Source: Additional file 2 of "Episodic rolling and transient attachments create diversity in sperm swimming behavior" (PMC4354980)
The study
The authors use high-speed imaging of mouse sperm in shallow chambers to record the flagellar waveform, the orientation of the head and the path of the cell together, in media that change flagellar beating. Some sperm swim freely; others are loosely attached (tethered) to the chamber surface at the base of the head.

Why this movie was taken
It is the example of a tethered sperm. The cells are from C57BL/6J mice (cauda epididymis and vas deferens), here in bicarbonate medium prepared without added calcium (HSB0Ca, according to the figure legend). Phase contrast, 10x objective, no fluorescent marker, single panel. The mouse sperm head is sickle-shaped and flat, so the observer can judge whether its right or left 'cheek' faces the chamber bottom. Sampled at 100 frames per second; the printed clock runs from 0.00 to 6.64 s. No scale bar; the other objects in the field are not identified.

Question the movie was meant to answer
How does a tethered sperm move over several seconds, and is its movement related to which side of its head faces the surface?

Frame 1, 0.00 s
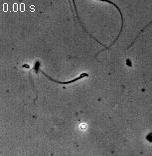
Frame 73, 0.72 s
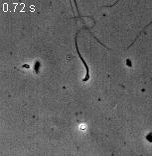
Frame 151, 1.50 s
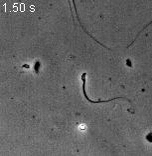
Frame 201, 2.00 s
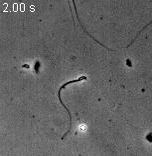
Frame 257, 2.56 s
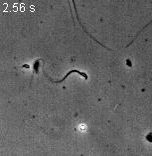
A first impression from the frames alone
Pivot direction reverses with both apparent changes of cheek, so the cell turns toward its hook in either orientation. In the frames the cell pivots clockwise until about 2.7 s. The hook then changes sides and it pivots counterclockwise. By 5.64 s the hook is back on its first side and clockwise turning returns. Beat rate hardly changes. Inference: the motor bias is fixed in the cell's own frame, and rolling mirrors it in the lab frame. A sperm could then change course by rolling, without changing its dynein activity. The return on the second roll makes a one-off change at the tether less likely, but this is one cell.

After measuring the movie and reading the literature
Rolling over reverses a tethered sperm's spin
A mouse sperm stuck to glass by its head pivoted toward the hooked side of its head, and both of the two times it rolled onto its other cheek the pivot reversed while the tail's beat rate hardly changed, which is what the source paper made this movie to show.

What could not be tested comes first. Nothing here measures the motors, or the beat asymmetry in the cell's own frame through a roll. The count is two rolls in one cell, plus one other tethered cell whose hook side I could read only by eye.

Within that limit the observation holds. A mouse sperm stuck to glass by its head swivels about that point. I tracked its midpiece in every decoded frame. It turned clockwise by 378 degrees to 2.7 s, counterclockwise by 166 degrees to 4.5 s, and clockwise again from 5.65 s. Turning is built from beats: 27 of 28 beat steps go clockwise on the first cheek and 13 of 13 counterclockwise on the other. A template score puts the hook on the first side in 91% of frames at the start, in 0-23% in the middle, and in 96-100% at the end. So 2 of 2 rolls reversed the pivot, toward the hook each time. Beat rate stayed at 8.1-8.8 Hz.

Some measurements cut against a tidy story. The fitted pivot changes come slightly before the hook visibly changes sides, though the fit assumes instant changes. The second roll is a long edge-on episode, during which counterclockwise turning continues and then stalls. Turning per beat is smaller on the second cheek, but the gap shrinks from 20.1 against 10.4 degrees to 17.3 against 13.4 when troughs replace peaks.

Cell f of Additional file 3 turned counterclockwise and then clockwise as its hook went from left to right by eye. The automated hook score was inconclusive there.

The likeliest cause is a bending bias fixed in the cell's frame and mirrored by the roll. A switch in the bias itself, or steering by contact of the asymmetric head, is not excluded. Unchanged dynein activity and a use in steering are inference.

The finding is the source paper's own. This movie's caption gives the cheek change and the switch at 2.78 s. The text concludes that orientation sets the waveform bias and spin direction with unaltered beat frequency, and Fig 4F shows a return on a second roll. The nearest other papers that I opened report the cheek-direction link in circling mouse sperm and roll-driven reversals in circling bovine sperm. What remains is the second reversal's timing and a tentative speed difference in one cell. Absolute rates need caution: Fig 4H,I show about 3-3.7 Hz against 8 Hz on the movie clock.

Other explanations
1. The beat asymmetry itself switches (calcium or dynein state) and the roll follows or is incidental. For: the fitted pivot change comes slightly before each hook change, and cell-frame asymmetry was not measured. Against: it would have to switch with 2 of 2 rolls and back; beat rate is steady; no clear reversal occurs with the hook readable and unchanged. About 8%.
2. Surface contact or hook geometry steers the head. It gives the same mirrored turning and cannot be separated here; PMC6023239 words it as head shape. About 9% as the main cause.
3. Twisted tether recoiling, or a changed attachment. For: the paper infers brief release. Against: steady turning per beat, CW turning returns after the second roll, and net CW of 378 deg is undone by only 166 deg. About 3% as the main cause; it may change speed.
4. Focus, drift or tracking artefact. Against: fixed debris stays put, and the pivot is visible by eye and in two tracked features. Below 1%.

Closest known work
Nearest: PMC4354980 (the source; opened): same cell, same finding, same inference. Left over: pivot numbers per beat and the second reversal's timing, which are measurements and not a new finding.
PMC6023239 (opened, passages): mouse; non-rolling cells circle CW with left cheek down and CCW with right cheek down. Differs: holography, and no reversal of tethered pivoting at a roll in the passages read.
PMC8387022 (opened, passages): bovine; infrequent rolling changes the circling direction, CW to CCW or back, without significantly changing path curvature; tethered sperm rotate about the tether. Differs: species, no hook, and the tethered cells are not described as reversing by rolling.
PMC5680276 (opened, passages): tethered human sperm rotate at a speed set by the second harmonic; rolling is prevented.
PMC11809349 (abstract opening only, not opened): simulations of rotating asymmetric swimmers.

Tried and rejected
The first tracker failed after 4.4 s when the head turned bright; replaced by a predicted-angle tracker on a 12-20 px ring. The hook score is not readable at about 4.4-5.6 s and dips once per beat. Applying the main-movie hook template to cell f was inconclusive, so that repeat rests on unblinded reading by eye. A reversal without a roll was looked for and not clearly seen, but 1 cell over 6.6 s is a weak test. Speed asymmetry was retested with troughs and shrank. Only every second frame is kept, limiting roll times to 0.02 s. Duo c in Additional file 3 was not scored (overlapping cells).

